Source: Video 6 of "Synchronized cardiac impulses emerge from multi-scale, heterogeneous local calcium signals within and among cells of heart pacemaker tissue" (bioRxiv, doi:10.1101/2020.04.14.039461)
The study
The authors image calcium in the intact, isolated sinoatrial node (the heart's pacemaker tissue) of one-to-three-month-old C57BL mice, kept at about 36 °C, to examine calcium signals within and among its cells. They distinguish local calcium releases (a rise in one part of a cell while the rest stays at baseline) from action potential-induced calcium transients (a rise throughout the cell).

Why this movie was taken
It is a higher-magnification view of a small region of the central node, pointing to two cell clusters, upper right and middle of the frame. Greyscale shows calcium indicator fluorescence (apparently Fluo-4 AM; brighter means more calcium). One panel, camera view; the matching figure cites a 10x water-immersion objective. Some preparations received cytochalasin B to limit contraction; whether this one did is not stated. The camera ran at 500-700 Hz, but this file's frame interval is not given and about half its frames are repeats. No clock or scale bar is visible.

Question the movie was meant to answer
What kinds of calcium signals do individual cells show, and how are they related in time within a cell, between neighbours and between the two clusters?

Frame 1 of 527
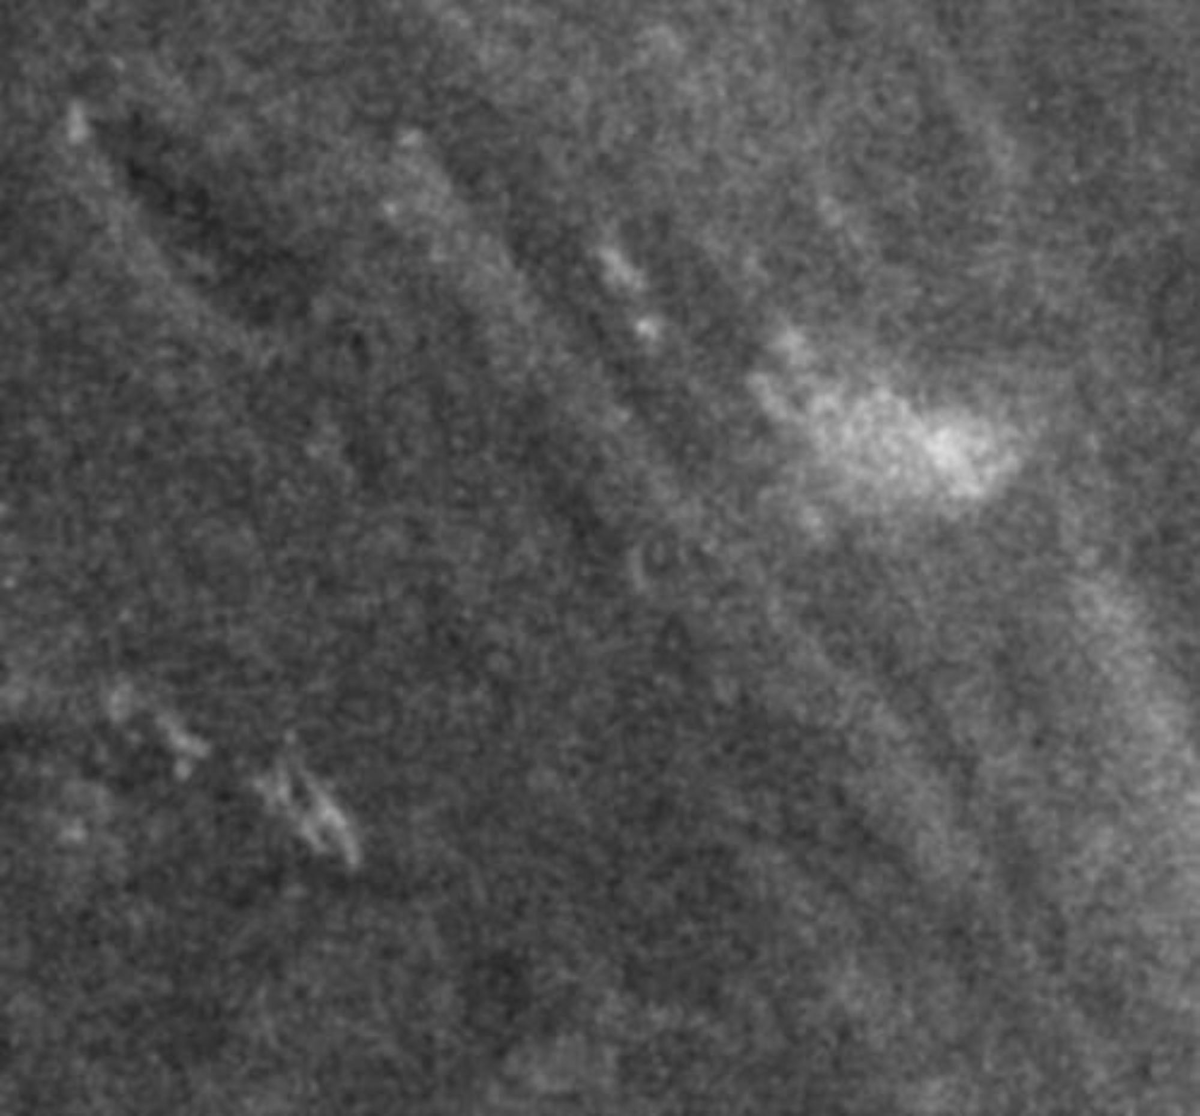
The sinoatrial node is a meshwork of small, electrically coupled pacemaker cells in which each beat emerges from two interacting systems. Work on isolated pacemaker cells shows that, during diastole, ryanodine receptors release calcium locally from the sarcoplasmic reticulum. The sodium-calcium exchanger extrudes that calcium and so carries inward current, which helps HCN and calcium channels bring the membrane to threshold. The action potential then opens L-type channels and triggers release throughout the cell, after which SERCA and the exchanger clear the calcium. The open question is how this plays out in intact tissue: whether neighbours fire together, fire at different rates, or only release calcium locally.

At this moment most of the tissue probably sits near diastolic calcium. The elongated cells lie roughly parallel as faint, evenly dim strands, with no transient filling the field. One compact patch is much brighter than its surroundings, and a few small spots and a short, frayed strand at some distance from it also stand out. The patch could be cells caught mid-transient, or cells with high resting calcium, heavier dye loading or greater thickness; a single frame cannot separate these. Brightness that later falls and returns would identify active signalling.

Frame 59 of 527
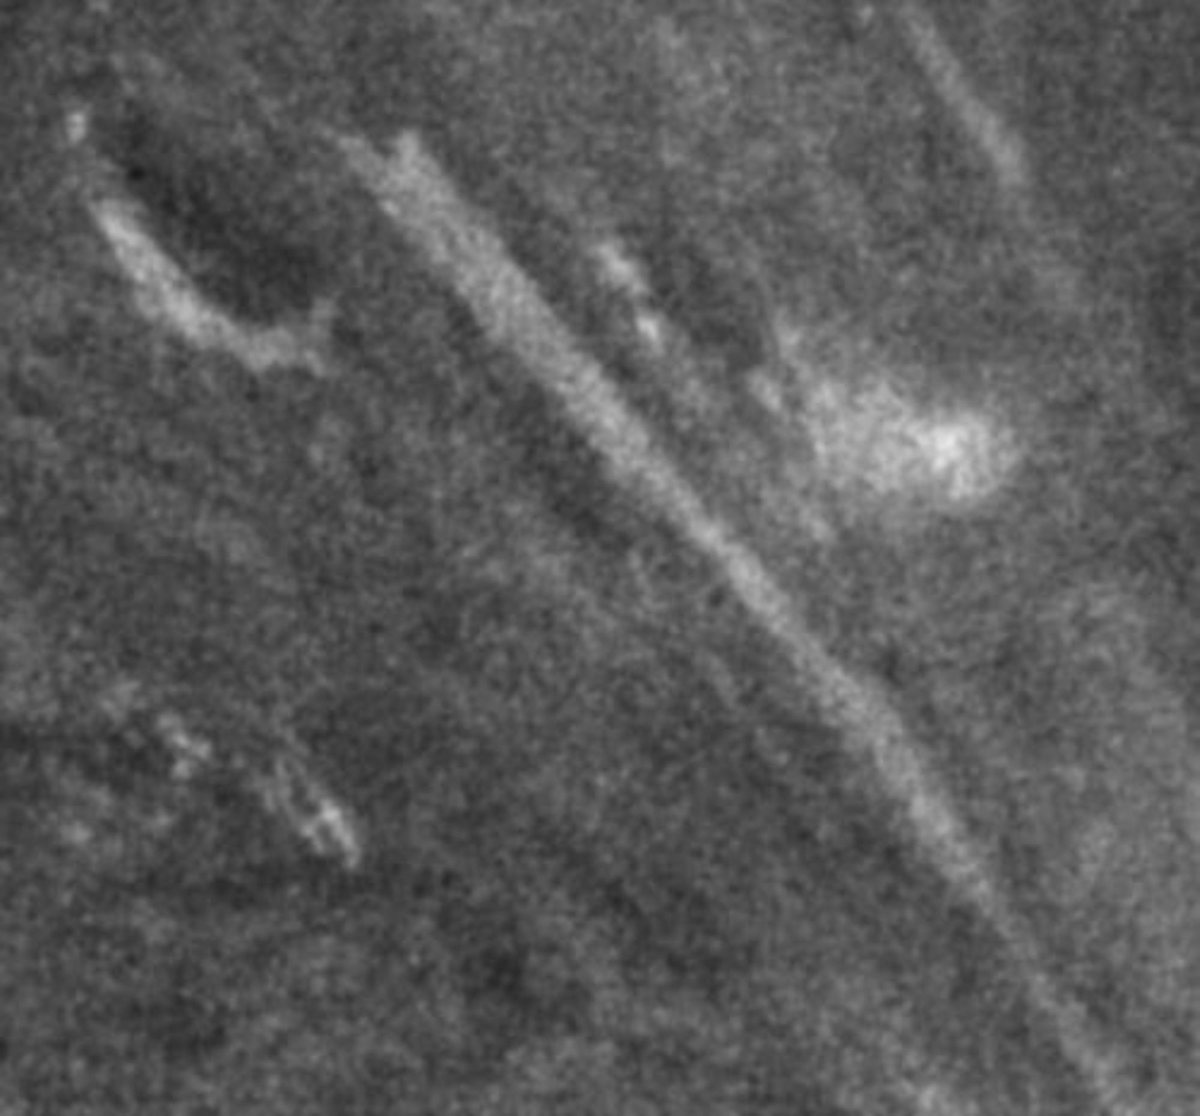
The cells fire action potential-induced calcium transients one group after another, and the central group prepares its firing with spreading local releases. A thin cell in the upper-right cluster rises first, near frame 12; a second strand beyond the bright patch follows near 24, and both decline. The long central strand, possibly several cells end to end, and a distant curved cell fire together only near 57. Their rise is abrupt and their decay slow, as expected for triggered release followed by SERCA and exchanger clearance.

From about frame 22 to 24, over 30 frames earlier, small spots appear in the central strand and in dim cells flanking it. They widen slowly as paired fronts, and one focus in the strand's lower middle becomes bright, while most of the strand stays dim. These are probably diastolic local releases in which ryanodine receptors recruit their neighbours. Their timing suits a role in reaching threshold but does not prove one.

The central and curved strands faded early on, so they were probably finishing an earlier transient at the start. The bright patch barely changes, favouring static fluorescence. The lag between groups could reflect slow conduction or separate pacing.

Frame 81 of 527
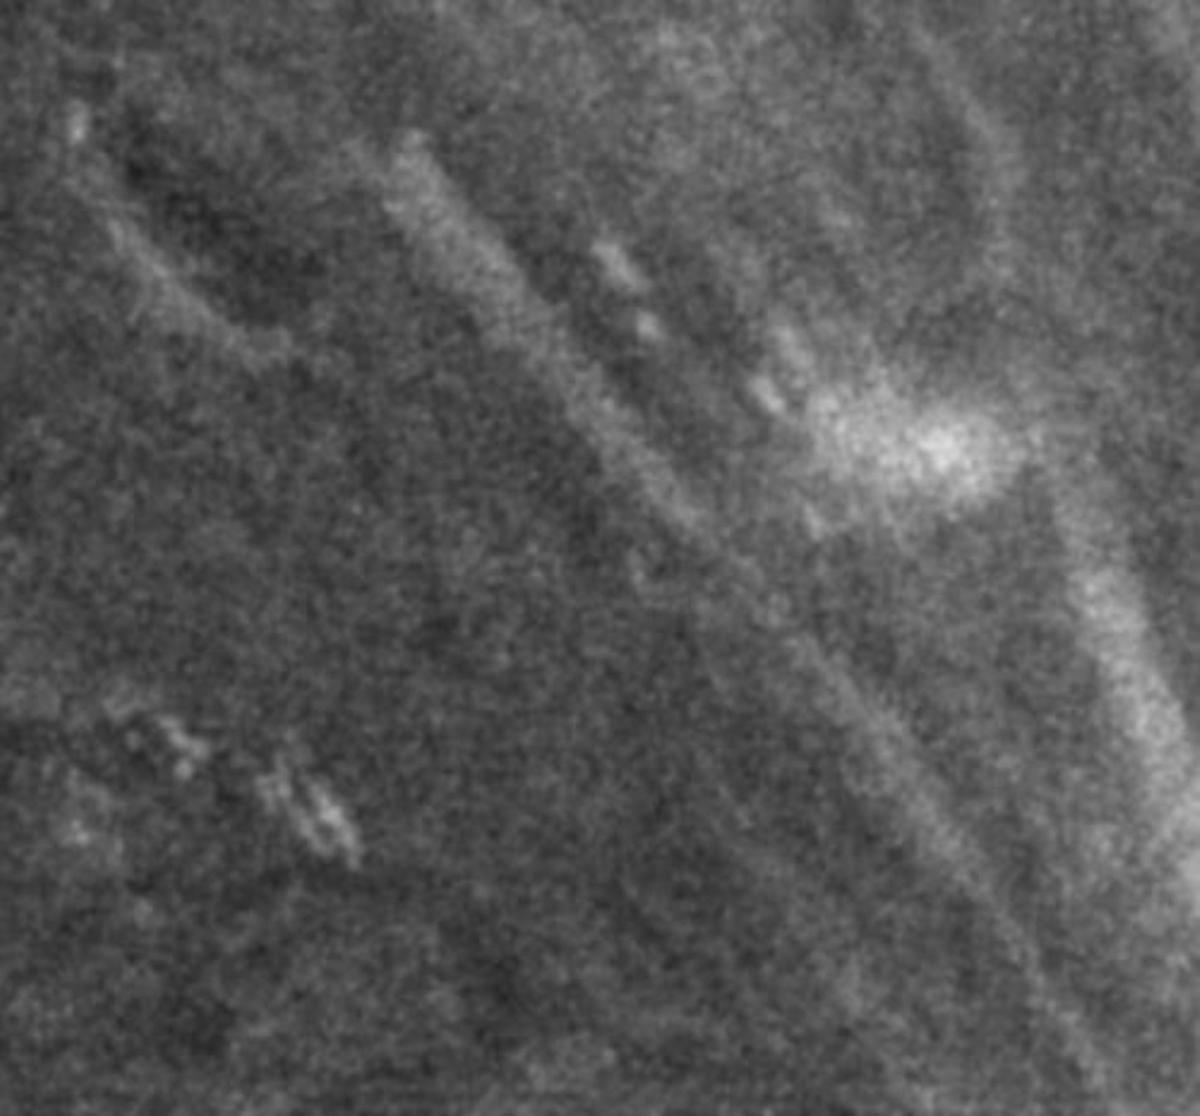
The central strand and the curved cell now recover from their transients, while a strand beyond the bright patch completes a transient that began about 9 frames after theirs, so the two groups are offset but overlap. The central and curved cells stay high briefly, then dim together, as expected when SERCA and the sodium-calcium exchanger clear calcium. Their shared timing suggests coupling or a common drive. The central strand dims with a step in brightness partway along it, which supports my guess of cells joined end to end, though thickness or focus could also produce it.

The strand beyond the patch begins to rise while the central strand is still bright and lights along most of its visible length. A strand at the far upper edge brightens at the same frame. The first is the strand that fired before the central one, so this is its second transient, about 43 frames after the last. One repeat cannot yet separate different rates from a fixed delay. The patch and frayed strand still show no clear transient.

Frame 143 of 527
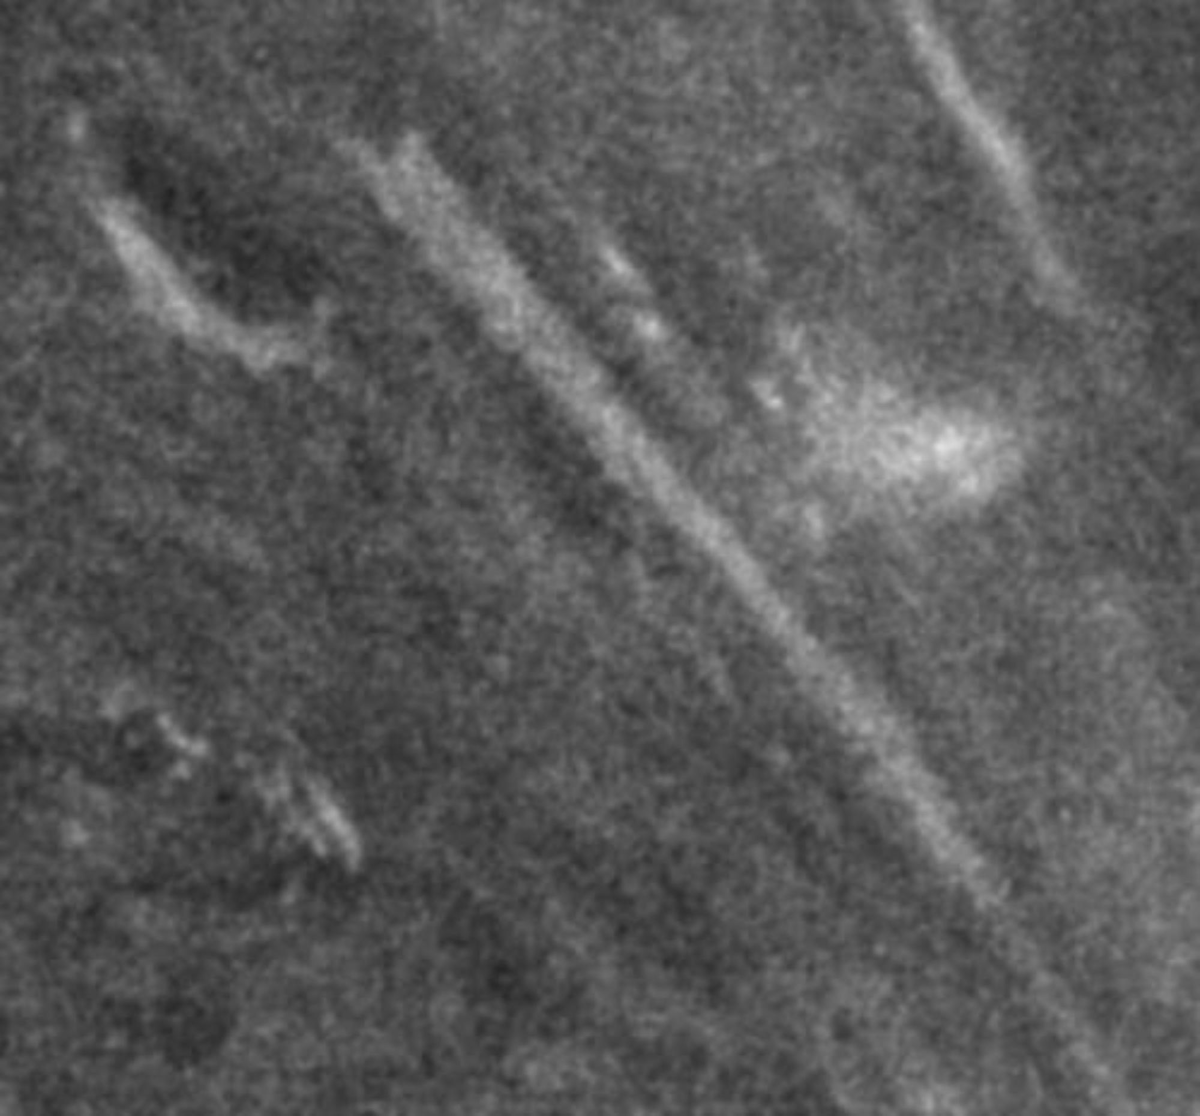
The neighbouring groups now look as if they pace at different rates, and local releases again build up in the central group before it fires. The strand beyond the patch recovers, rests, then fires near 110 and recovers while the central strand and curved cell stay dim, giving two transients to their none. The thin upper-right cell fires about 5 frames after that strand this time, whereas it led earlier, so a single conduction path with a constant order is unlikely. Weak coupling between groups with their own rhythms, or blocked conduction of alternate beats, could each explain this.

From about frame 110, more than 30 frames before the central firing, spots appear in the central strand and in dim cells on both sides of it. They enlarge slowly, and the lower-middle focus again becomes the brightest. The return of these patches at the same stage makes diastolic local release more convincing, and shows that it involves several neighbouring cells. In isolated pacemaker cells such releases drive exchanger current toward threshold; here the timing fits, but causation is unproven. The central and curved cells then light together again, strengthening the case for a shared drive.

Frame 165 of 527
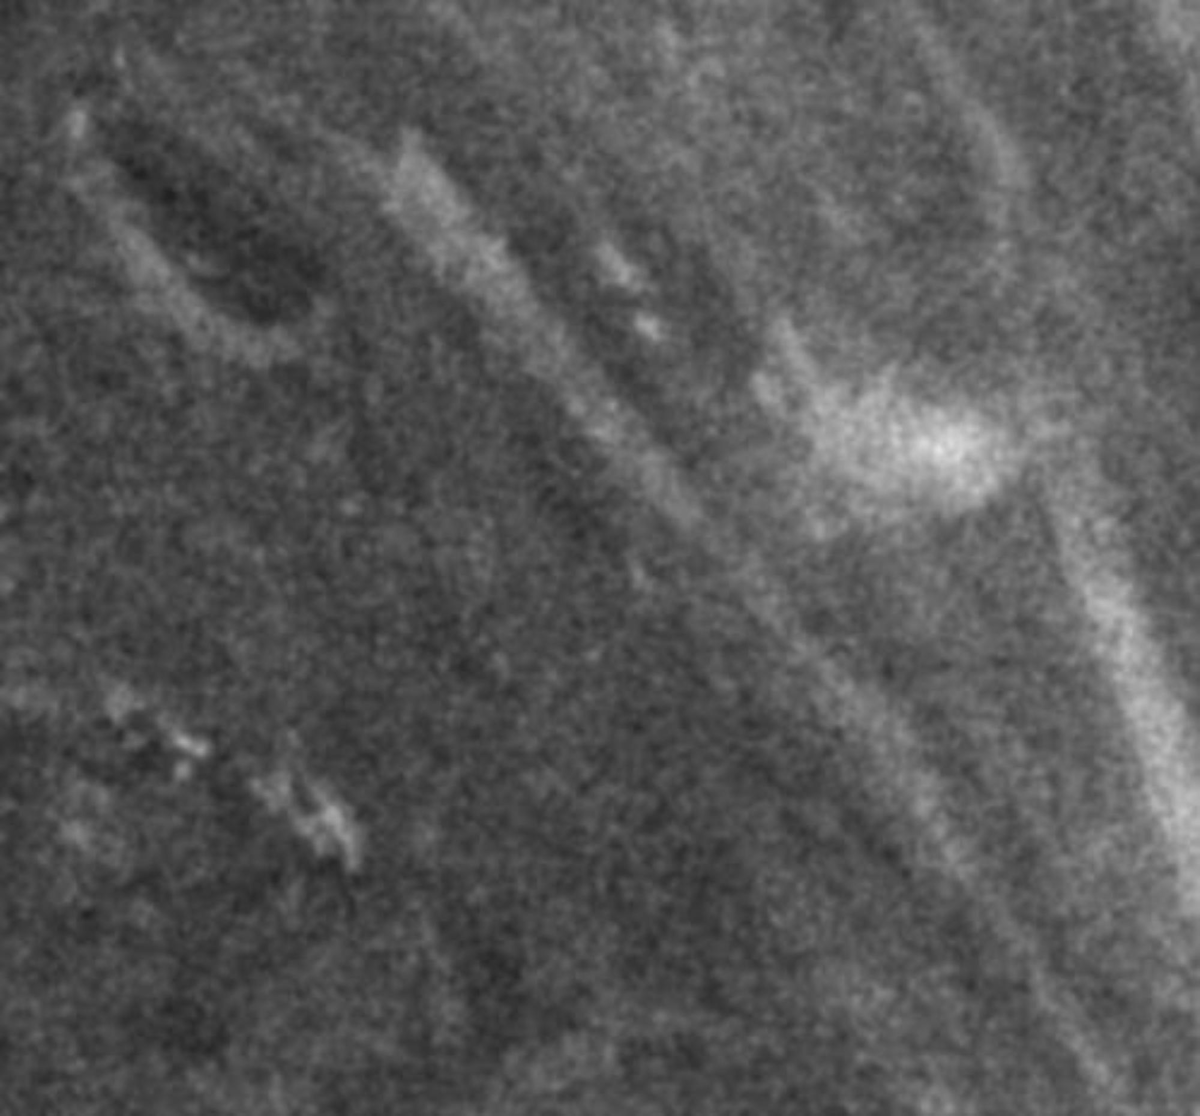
The strand beyond the patch begins another transient while the central strand is still high, then stays bright as the central and curved cells recover. It had already fired twice between the central strand's two firings, so the recurrence suggests a roughly two-to-one relation. The delay has grown slightly, from about 9 to 11 or 12 frames, so two cycles cannot tell locked pacemakers or failed alternate beats from two rhythms that merely run close to two to one.

Within the central strand, the middle leads by about one frame and the upper and lower stretches follow together. The lower part declines slightly sooner, leaving the upper part brighter past a step like the earlier one. This fits linked cells that fire almost together but differ in calcium load or clearance by SERCA and the exchanger. The thin upper-right cell recovers without refiring, while the far upper-edge strand again rises with the strand beyond the patch. No distinct local release is evident.

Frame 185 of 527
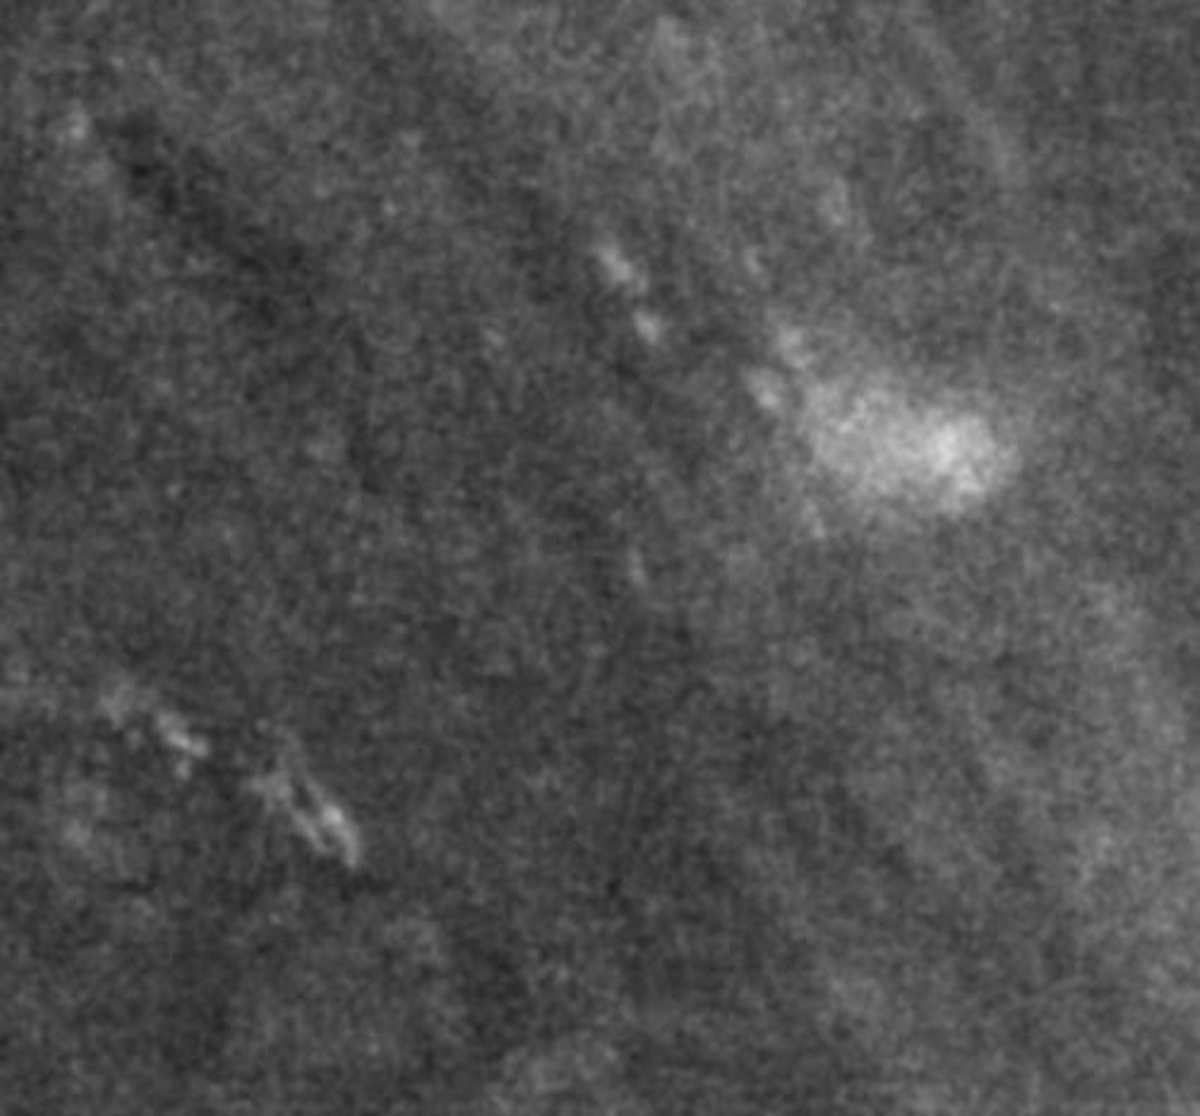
All the active groups are now returning to diastole together, so cells that fired at different times share a quiet window. The upper part of the central strand keeps its calcium longest, but the strand and the curved cell are both near background well before this frame. The strand beyond the patch, which fired later, follows: its end next to the patch dims first, its middle lingers, and only a faint haze remains. The thin upper-right cell has also nearly faded. No group refires, as expected while SERCA refills the stores and the exchanger extrudes calcium.

If the groups keep a two-to-one relation, the strand beyond the patch should fire again before the central strand does. The patch, small spots and frayed strand stay bright throughout, strengthening the case for static fluorescence. A faint speck on the recovering strand beyond the patch is too brief to call a local release.

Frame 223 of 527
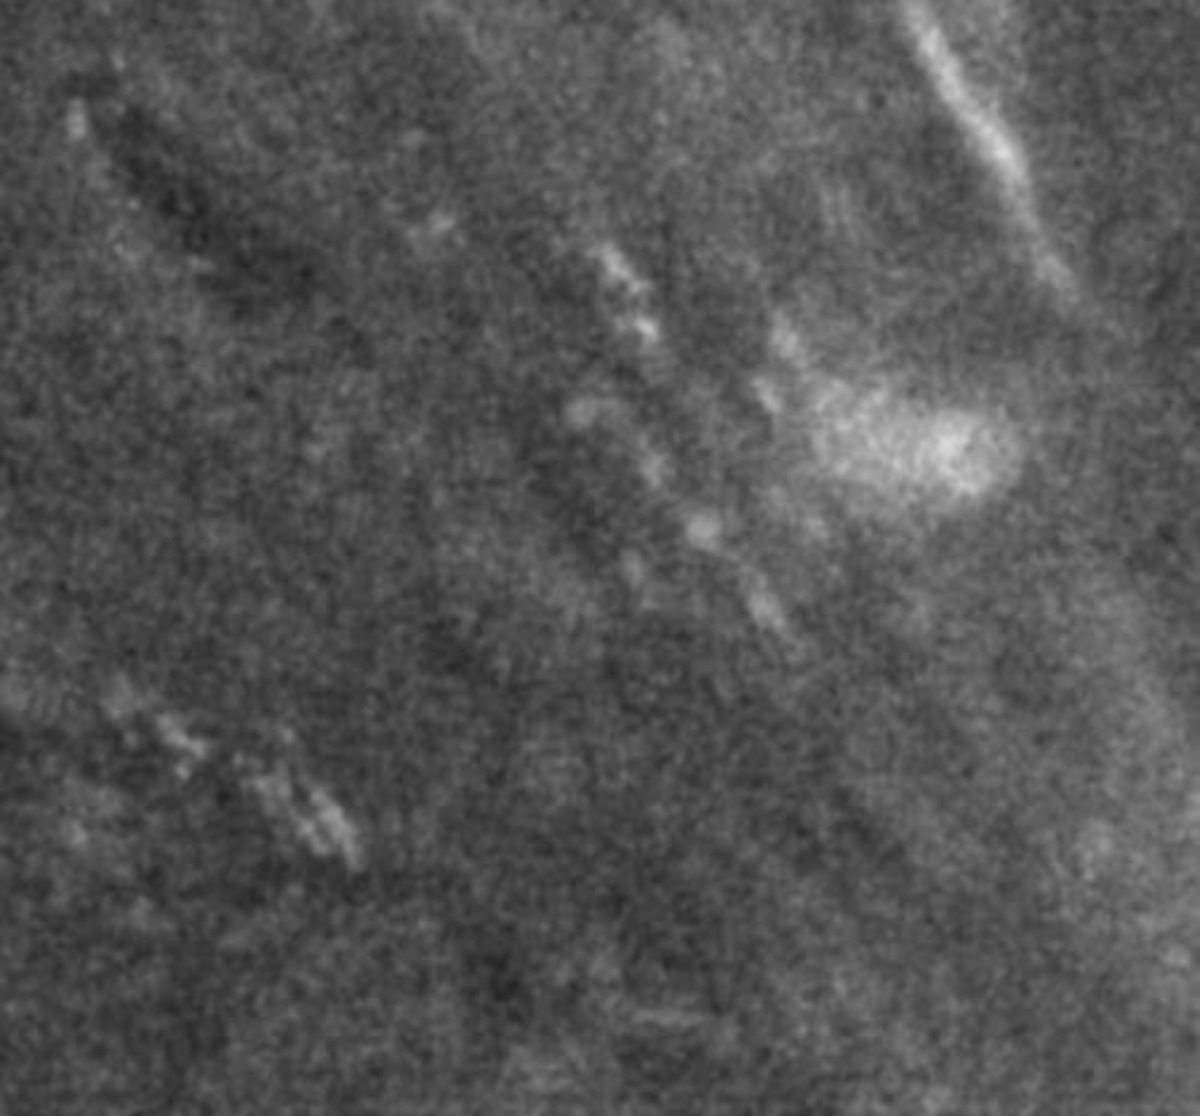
The central group is releasing calcium locally at many sites, ahead of any transient that fills it. From about frame 186, nearly 40 frames before the strand fires, one focus in its lower middle brightens, widens and splits into two fronts that creep apart, as release recruiting neighbouring ryanodine receptors would do. Dim cells flanking the strand light in patches from about 195, so the build-up is shared by several cells. By now separate spots dot the strand with dimmer stretches between. Their slow growth makes diastolic local release much more likely than the onset of a transient.

Meanwhile, the strand beyond the patch fires abruptly along its visible length, then fades slowly to near rest. This is its second transient since the central strand last fired, as predicted for a two-to-one relation, though chance or intermittent conduction remains possible. It shows no comparable foci beforehand.

The thin upper-right cell fires about 9 frames later and stays bright while the strand recovers. A broader cell beside its top rises 2 to 3 frames before it, so its excitation probably comes from that side, not from the strand. The curved cell shows no transient.

